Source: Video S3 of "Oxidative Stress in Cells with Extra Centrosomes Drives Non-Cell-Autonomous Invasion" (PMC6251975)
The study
The authors ask whether human cells with extra centrosomes affect neighbouring cells through what they release. Donor MCF10A.PLK4 mammary epithelial cells make extra centrosomes when doxycycline (DOX) switches on PLK4. Medium conditioned by donors is put on recipient MCF10A cells, which form ball-like acini in a 3D Matrigel and collagen-I gel.

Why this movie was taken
It shows recipient acini given medium from donors without DOX, which have a normal centrosome number (the control). Phase contrast, no fluorescent marker, single panel, 20× objective, at day 4 after treatment. One image every 10 min over 24 h according to the caption (the methods say 20 h). No clock or scale bar is visible in the frames supplied.

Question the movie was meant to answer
How do the shape, outline and position of acini in control medium behave over about a day?

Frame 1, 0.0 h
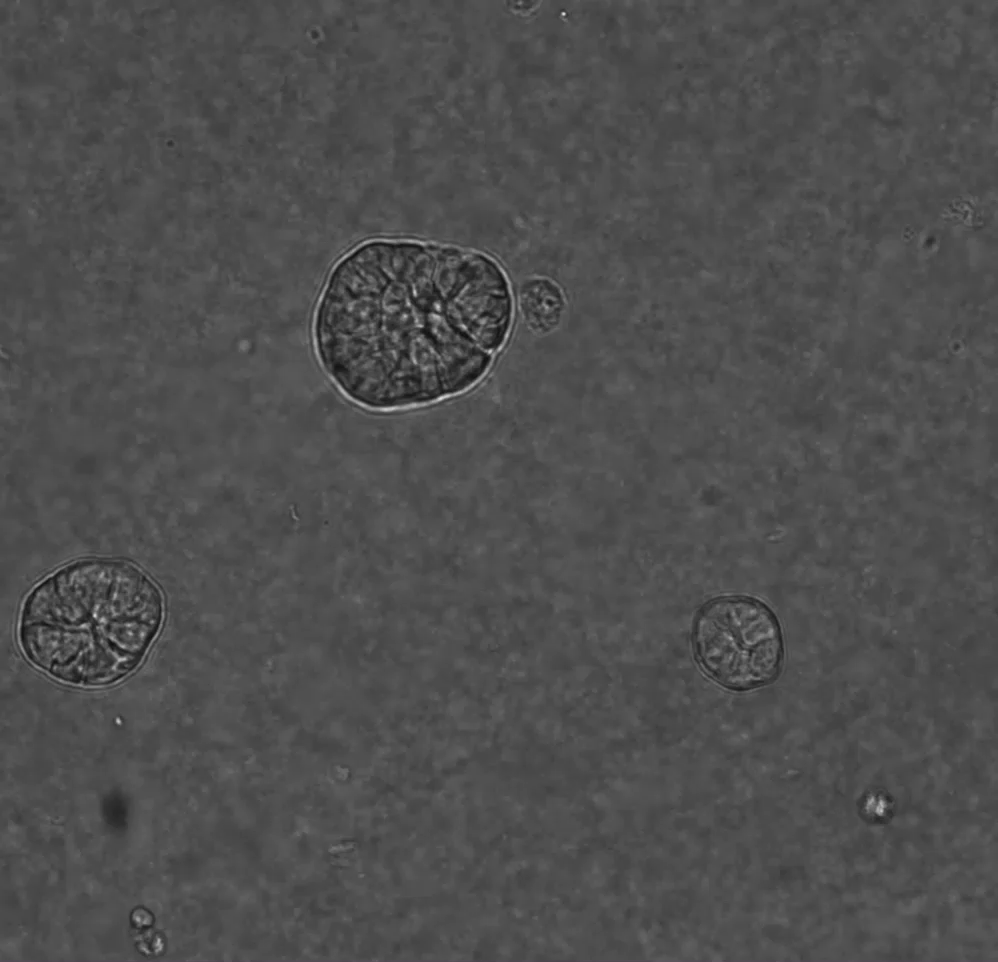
Each acinus here is a ball of MCF10A mammary epithelial cells, typically grown from one or a few founders in the Matrigel and collagen-I gel. In such cultures, E-cadherin junctions hold the cells together, while integrins anchor the outer cells to a laminin-rich basement membrane. Contacts with neighbours and matrix orient the cells; over a longer culture, proliferation slows and central cells die, leaving a lumen. An invasive response would break this order, with cells extending protrusions through the basement membrane into the collagen. The experiment asks whether material released by cells with extra centrosomes provokes that; these acini received medium from donors with normal centrosome number, so they set the baseline.

At the start, three acini are compact and smooth-edged, with no protrusions into the gel, consistent with cohesive cells and a contained boundary. In the two smaller ones, wedge-shaped cells meet near the centre, suggesting radial organisation, although phase contrast cannot show polarity proteins. No open lumen is evident. The largest acinus has a cleft between two lobes, perhaps from uneven growth or an earlier merger of two clusters. A small granular body lies beside it, possibly a poorly growing or dying cell or cluster; its viability cannot be judged from one frame.

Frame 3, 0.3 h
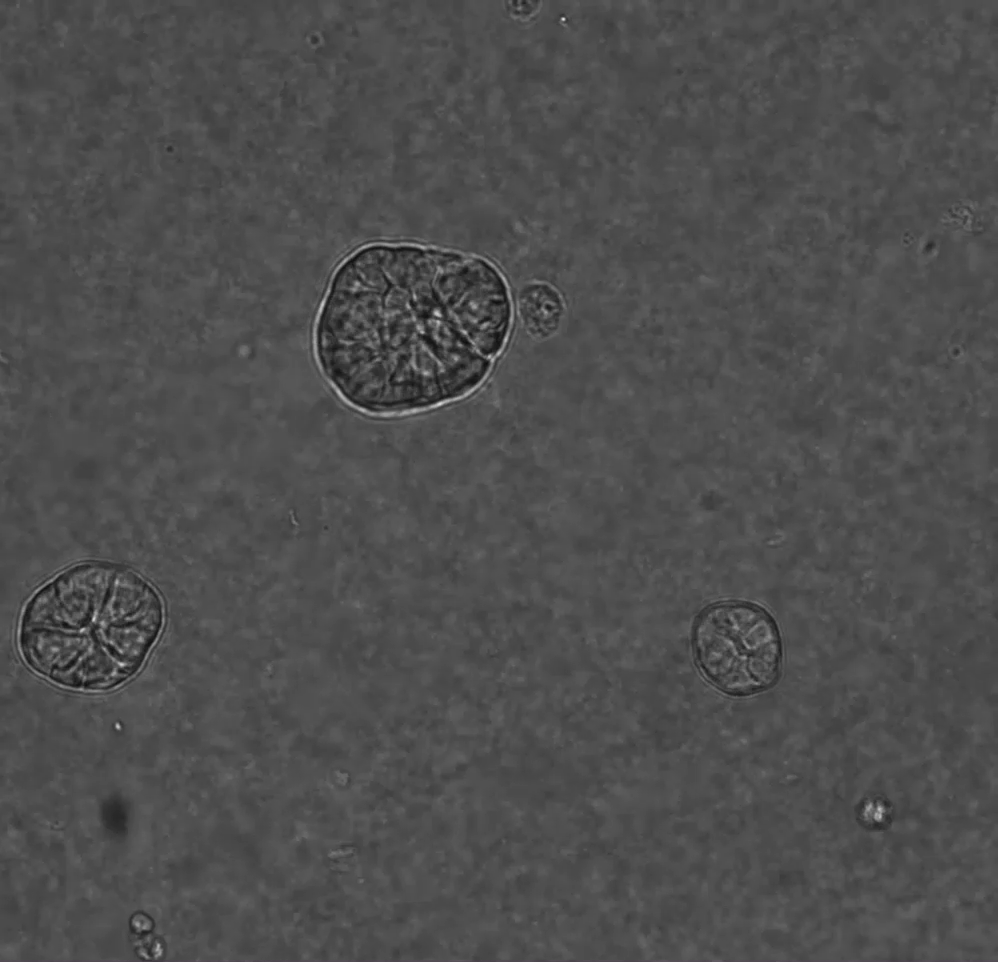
The acini hold their architecture over these 20 minutes: the outer cells keep each boundary smooth and send no protrusions into the gel. The acini and the debris around them shift together by the same small amount, so this is stage or gel drift rather than migration.

Inside the acinus nearest the lower cell pair, the borders between wedge-shaped cells now stand out more clearly and converge on one central point. Cells may be sliding slightly against their neighbours or reshaping as actomyosin tension and E-cadherin contacts adjust, which can happen within minutes. A small change in focal plane is at least as likely, since borders in the largest acinus also sharpen. The cleft between that acinus's two lobes persists, so the lobes have not visibly merged or separated further. Growth would be hard to detect this soon, because MCF10A cells typically take most of a day to divide.

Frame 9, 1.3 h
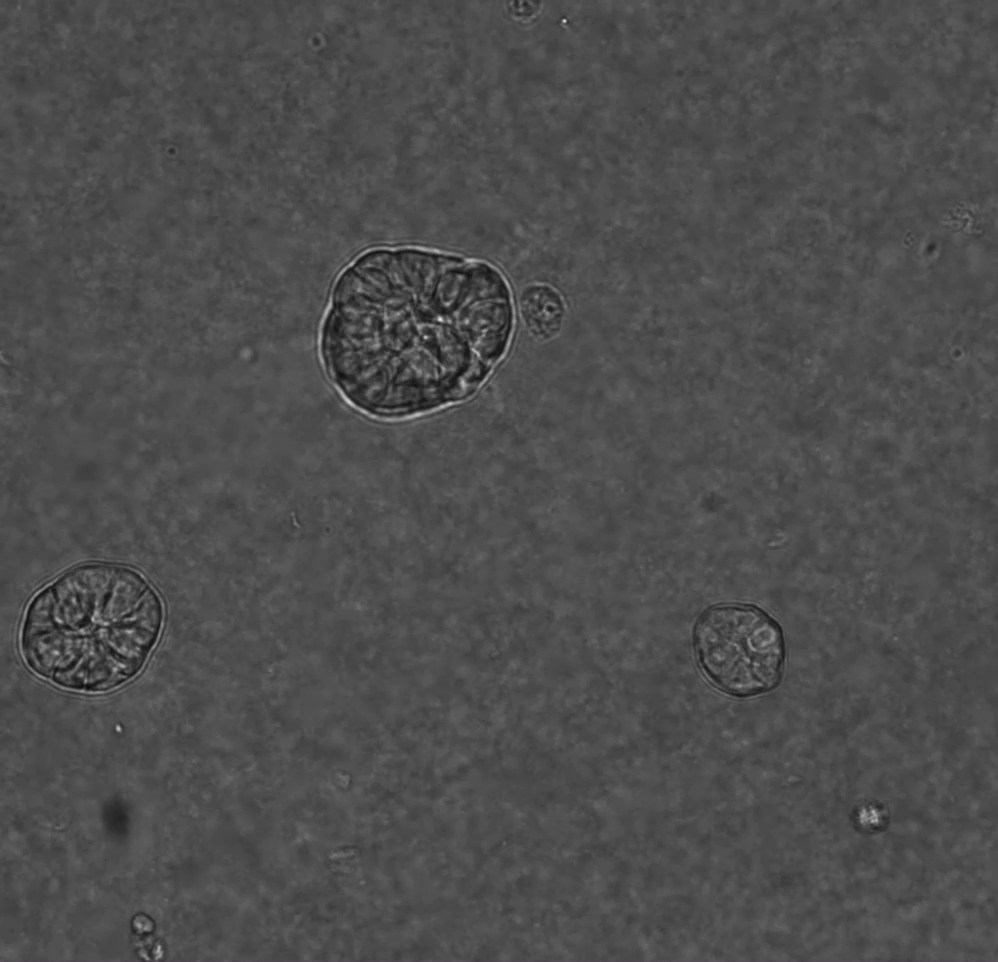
The cells of the largest acinus are rearranging while the acinus stays whole. The long cleft between its lobes breaks into shorter, branching borders, and the notch where it met the surface shifts along the margin as neighbouring cells change outline. These changes build over successive frames while the surrounding gel moves little, so cell movement is likely. The gel texture also sharpens during this hour, however, so settling of the focus contributes to the new detail. Cells probably slide past one another by remodelling E-cadherin junctions under actomyosin tension. Acini can rotate as they form in other mammary cultures (cited in PMC3972096), but here the internal pattern turns by only a few degrees in the image plane, which argues against coherent spinning; slow turning out of the plane cannot be excluded.

In the smallest acinus, one peripheral cell takes on a clear, rounded profile. It may be rounding for mitosis, but no chromosomes or division are visible, and a cell moving into focus would look similar.

All three acini stay contained and send no protrusions into the gel: internal motility here occurs without visible invasion.

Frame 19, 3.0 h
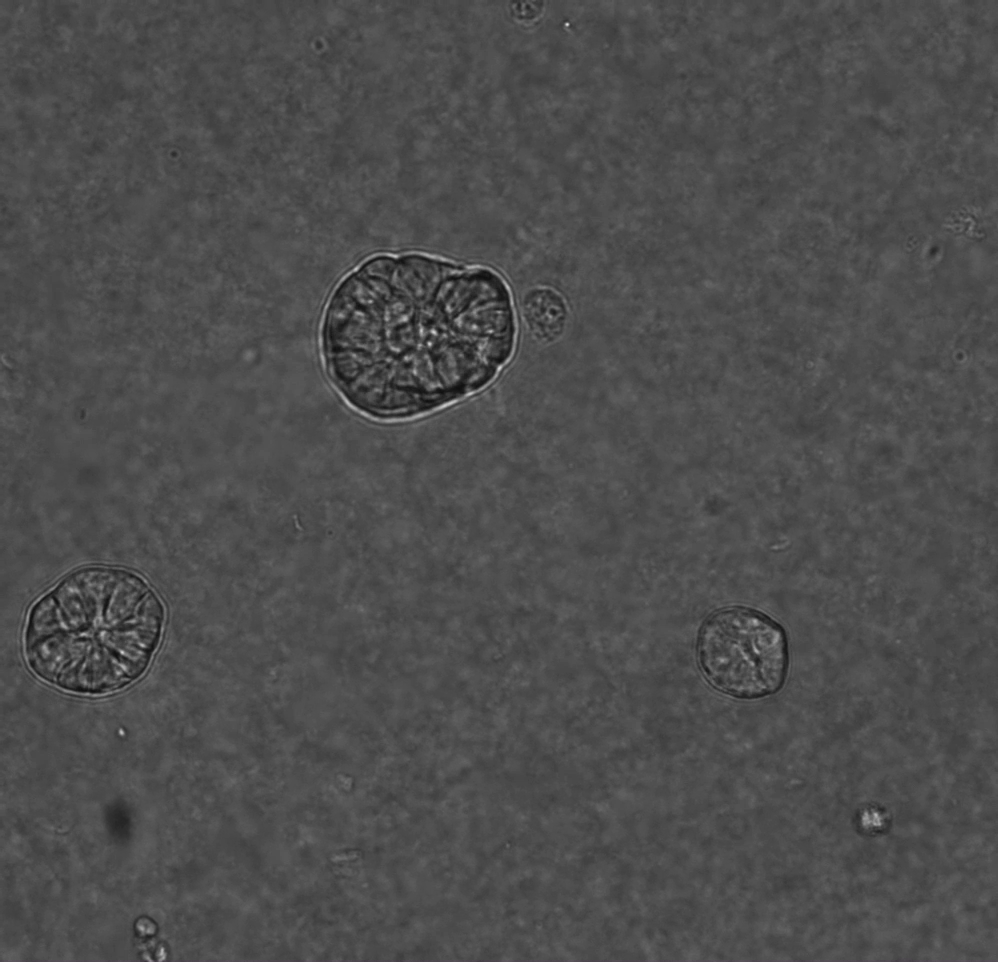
The cells of the largest acinus keep exchanging positions or reshaping against one another while the cluster stays sealed. In its smaller lobe, rounded outlines give way over successive frames to wedge-shaped cells fanning from a point near the lobe junction, and a dark border builds along the lower margin. The upper surface becomes slightly scalloped, probably because individual outer cells bulge and contract beneath the matrix. These are shallow contours, not protrusions. Progressive change inside a nearly still gel supports active junction remodelling, though a turning cluster would also bring different cells into focus.

In the smallest acinus, the rounded peripheral cell is still present at 3.0 h, smaller and less crisp than at 1.3 h, while a dark border lengthens beside it toward the opposite margin. A profile that lasts this long without dividing is unlikely to be a mitotic cell; it is more likely an interphase cell seen in cross-section, with the neighbouring junction lengthening or coming into focus.

The third acinus retains its radial organisation, showing that not all control acini rearrange equally.

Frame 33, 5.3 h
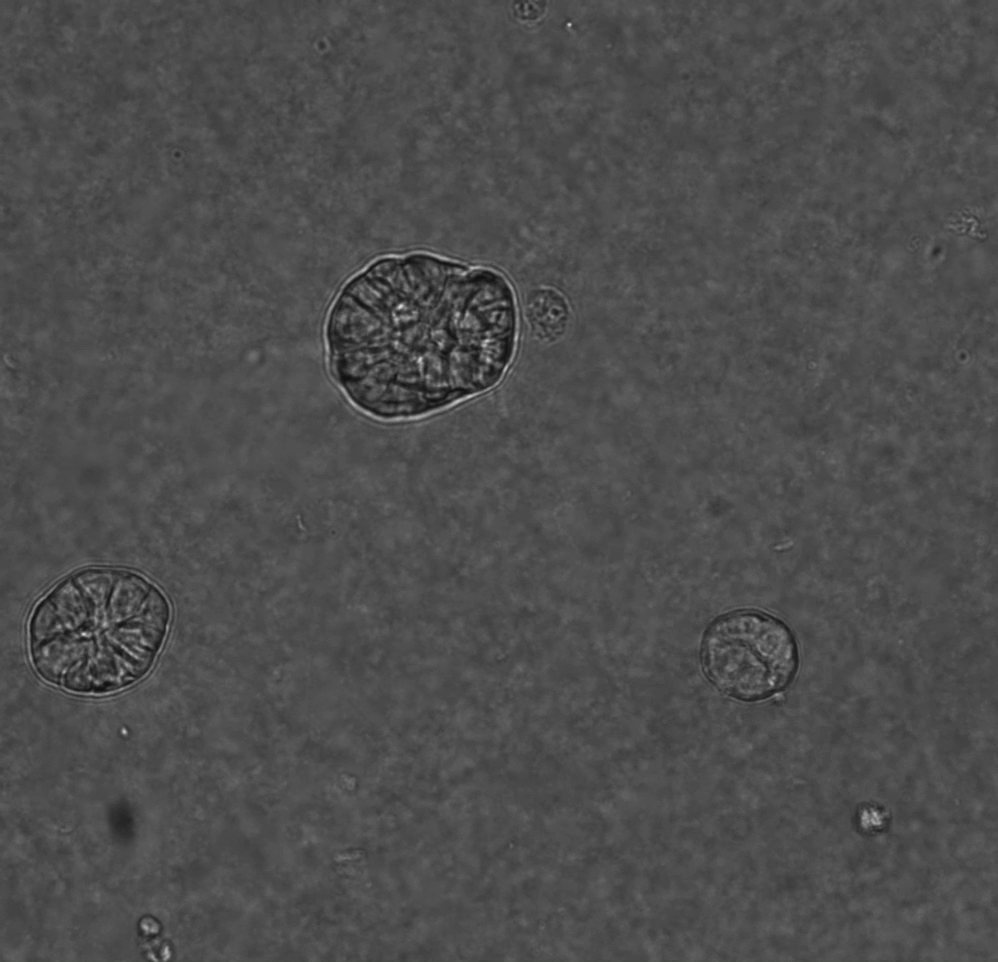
The smallest acinus becomes rounder: the flattened side and corners it had at 3.0 h give way, mostly after 4.5 h, to a nearly circular outline. It widens slightly without growing taller, which points to reshaping more than growth. Inside, the straight dark border becomes a curved one around broad, rounded cells. Its cells have probably shifted so that cortical tension and cohesion smooth the surface, although a turning acinus could carry its flat face out of view. A tiny granular body appears on its lower margin by 5.0 h. It could be a bleb, a shed fragment or debris, and it does not form an invasive strand.

In the largest acinus, the fan in the smaller lobe gives way to rounder profiles, while wedge-shaped cells line up along the opposite upper margin. Its outer contour scallops slightly more but stays closed, so internal movement continues without spreading. The third acinus keeps its radial order. None of the three migrates beyond the shared drift.

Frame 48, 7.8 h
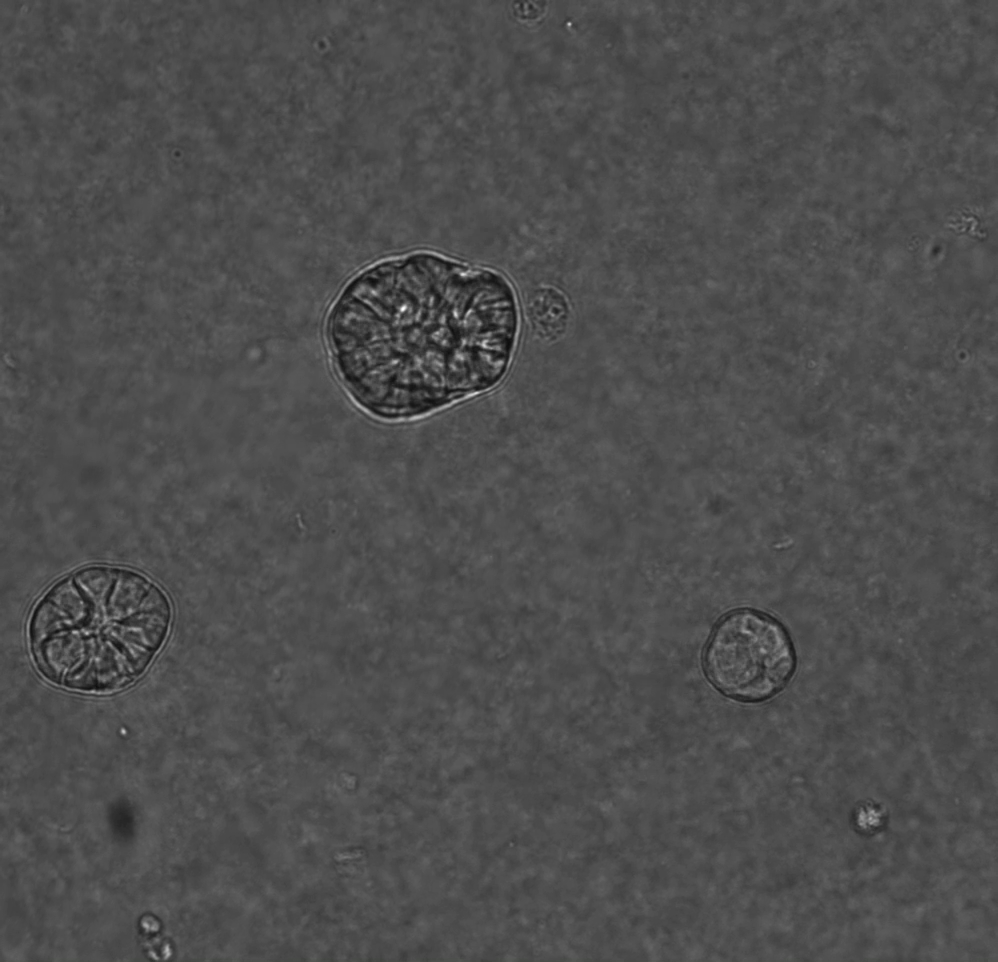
A cell in the smallest acinus rounds up, probably entering mitosis. The long curved border inside this acinus persists to about 7.2 h. From about 7.5 h one cell on the side away from that border becomes a large, nearly circular, finely mottled profile that fills much of the section by 7.8 h and pushes its neighbours into short, crowded borders. Such fast swelling of a single outline, within about 30 minutes, fits mitotic rounding, in which a cell raises its cortical tension and loosens its flat contacts. Chromosomes are not labelled, so a cell turning into focus remains possible. The acinus becomes rounder and slightly taller without growing. The granular body on its margin is no longer visible at the end, so it has not become a strand.

In the largest acinus, wedge-shaped cells again fan across the smaller lobe, and the upper notch between the lobes begins to deepen, so cells rearrange while the surface stays sealed. The third acinus now also changes: a broad, rounded cell profile interrupts its radial pattern, with no division resolved there. All three stay in place, without protrusions, so internal mobility remains uncoupled from invasion.

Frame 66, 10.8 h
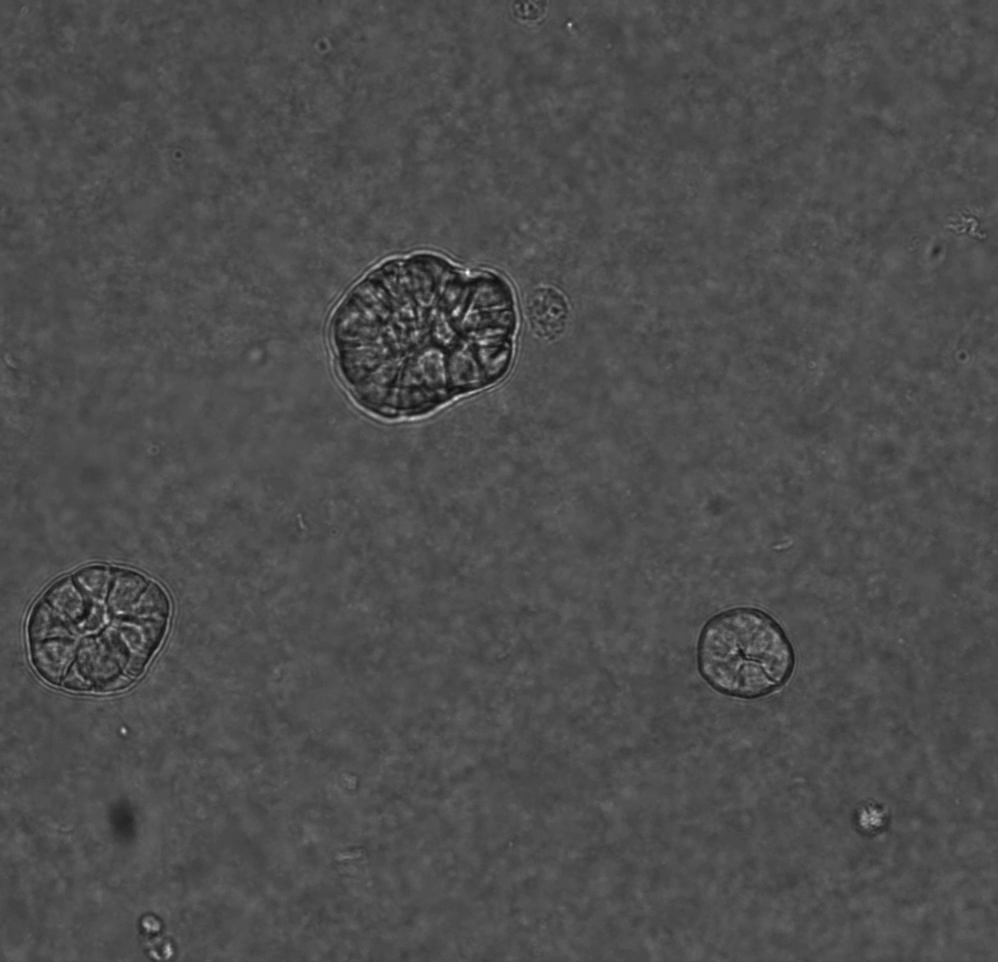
The smallest acinus probably completes a cell division. The large rounded cell seen at 7.8 h is replaced at 8.0 h, within one 10-minute interval, by two profiles separated by a dark band, and by 8.8 h these sit as neighbouring wedges in a radial packing that lasts to 10.8 h. About half an hour of rounding followed by an abrupt split fits mitosis and cytokinesis, although no chromosomes are labelled. The two daughters apparently stay joined within the acinus, so its outline remains nearly round.

The third acinus may divide too. A rounded cell away from the largest acinus elongates at about 8.5 h and gives way to two less distinct profiles by 9.7 h, a weaker case. Another cell at its lower margin rounds into a large circular profile from 10.5 h and is still round at 10.8 h, as expected of a cell entering mitosis. Beside it, borders that met at one point now surround a small central compartment, which could be an incipient lumen or an inner cell in cross-section; no dying cells are resolved.

The largest acinus deepens its upper notch, mainly by about 9.2 h, as its margin grows more scalloped and its cross-section shrinks by a few per cent. A clear rounded cell appears near its lobe junction without a resolved split. None of the acini extends into the gel, and all three stay in place.

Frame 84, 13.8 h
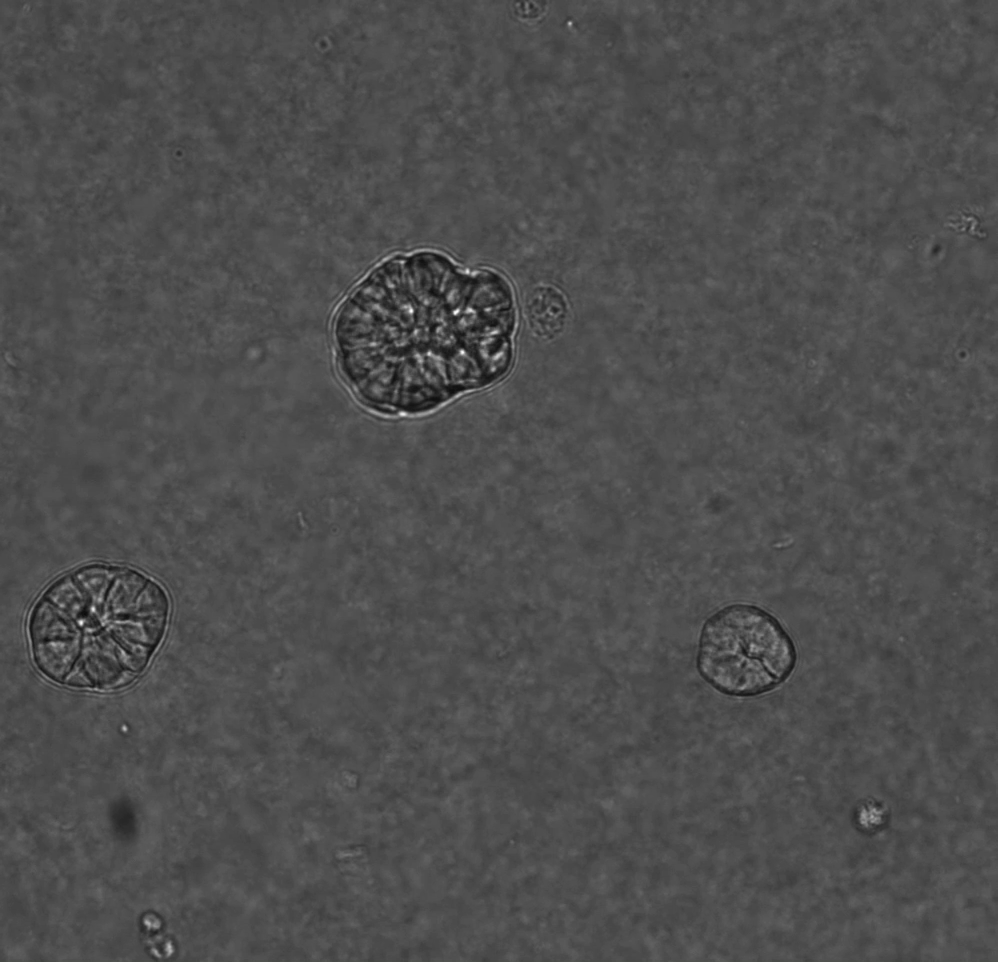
A cell in the third acinus probably divides. The large rounded cell at its lower margin, still circular at 11.0 h, is replaced from 11.2 h by a dark-edged oval against the margin and, by 11.5 h, a second compact profile nearer the centre, with a dark band between them. Both then become less rounded over the next hour, so the likely daughters are taken back into the radial packing. Rounding for about half an hour and then splitting fits mitosis, though without labelled chromosomes a shifting neighbour cannot be ruled out.

The small central compartment persists beside bright granules to about 13.2 h, then narrows to a sliver by 13.8 h as long borders again converge on the centre. This weakens the incipient-lumen reading, since a true lumen would be expected to persist or enlarge. The granules might be a dying cell's remains, but phase contrast cannot establish that.

In the largest acinus, the broad clear cells near the lower margin give way, mainly after 12.8 h, to narrower wedges pointing inward, probably through junction remodelling. The surface notch persists, so the lobes have not merged externally. The smallest acinus keeps its converging borders but becomes slightly angular. None of the three invades, migrates or clearly grows.

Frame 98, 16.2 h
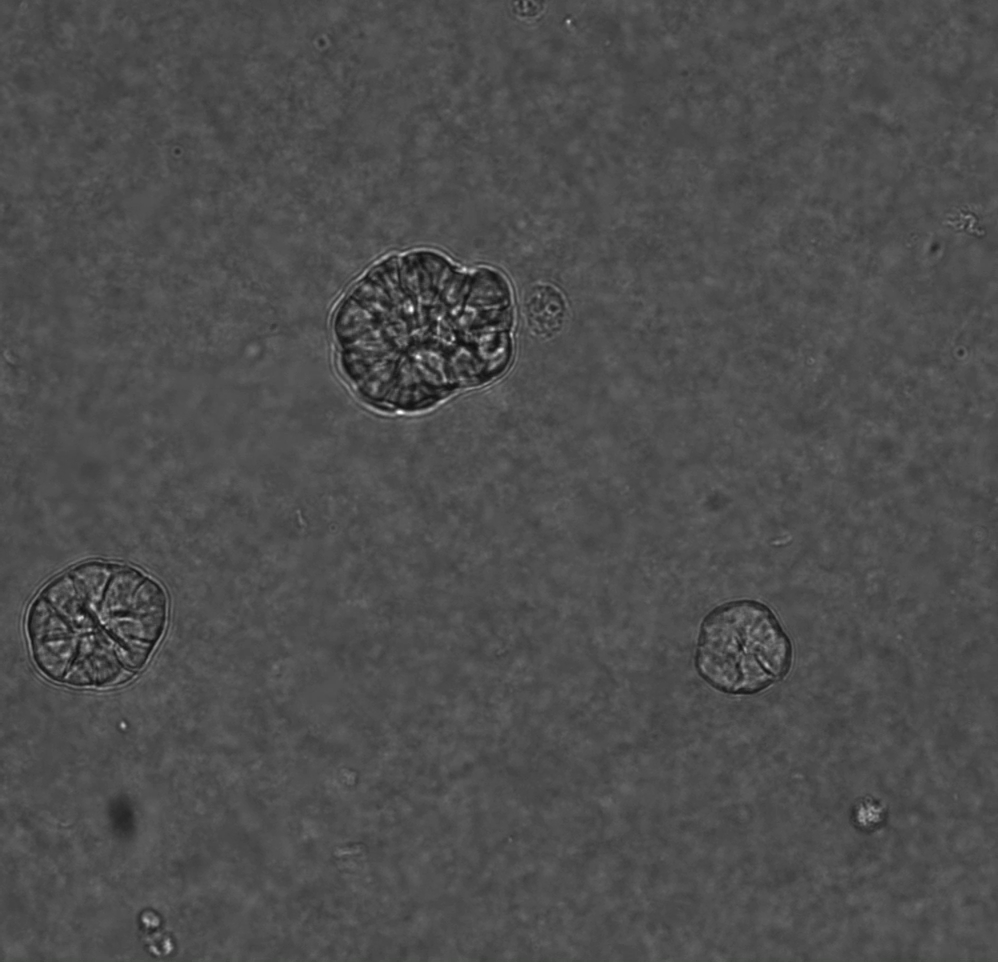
The third acinus closes its small central compartment into a seam. The sliver left at 13.8 h disappears by about 14.2 to 14.5 h, as the cells on either side meet along a short oblique border that joins an existing one and forms a long dark line from the centre toward the lower margin. Its cells are probably pressing together and lengthening a shared junction, as when a multicellular rosette resolves, although a slight tilt could bring a different border into view. No cavity opens, which further weakens the lumen reading. Most borders elsewhere in this acinus keep their places, so the change is local.

In the largest acinus, rounder profiles appear among the central wedges and the margin facing away from the small lobe becomes more indented, mainly from about 15 h. The smallest acinus also gains a shallow dent where a dark border reaches its surface. Tension along lateral borders may pull the surface inward while neighbouring cells bulge.

All three keep a closed edge and nearly constant size, so the surface changes remain local reshaping rather than invasion.

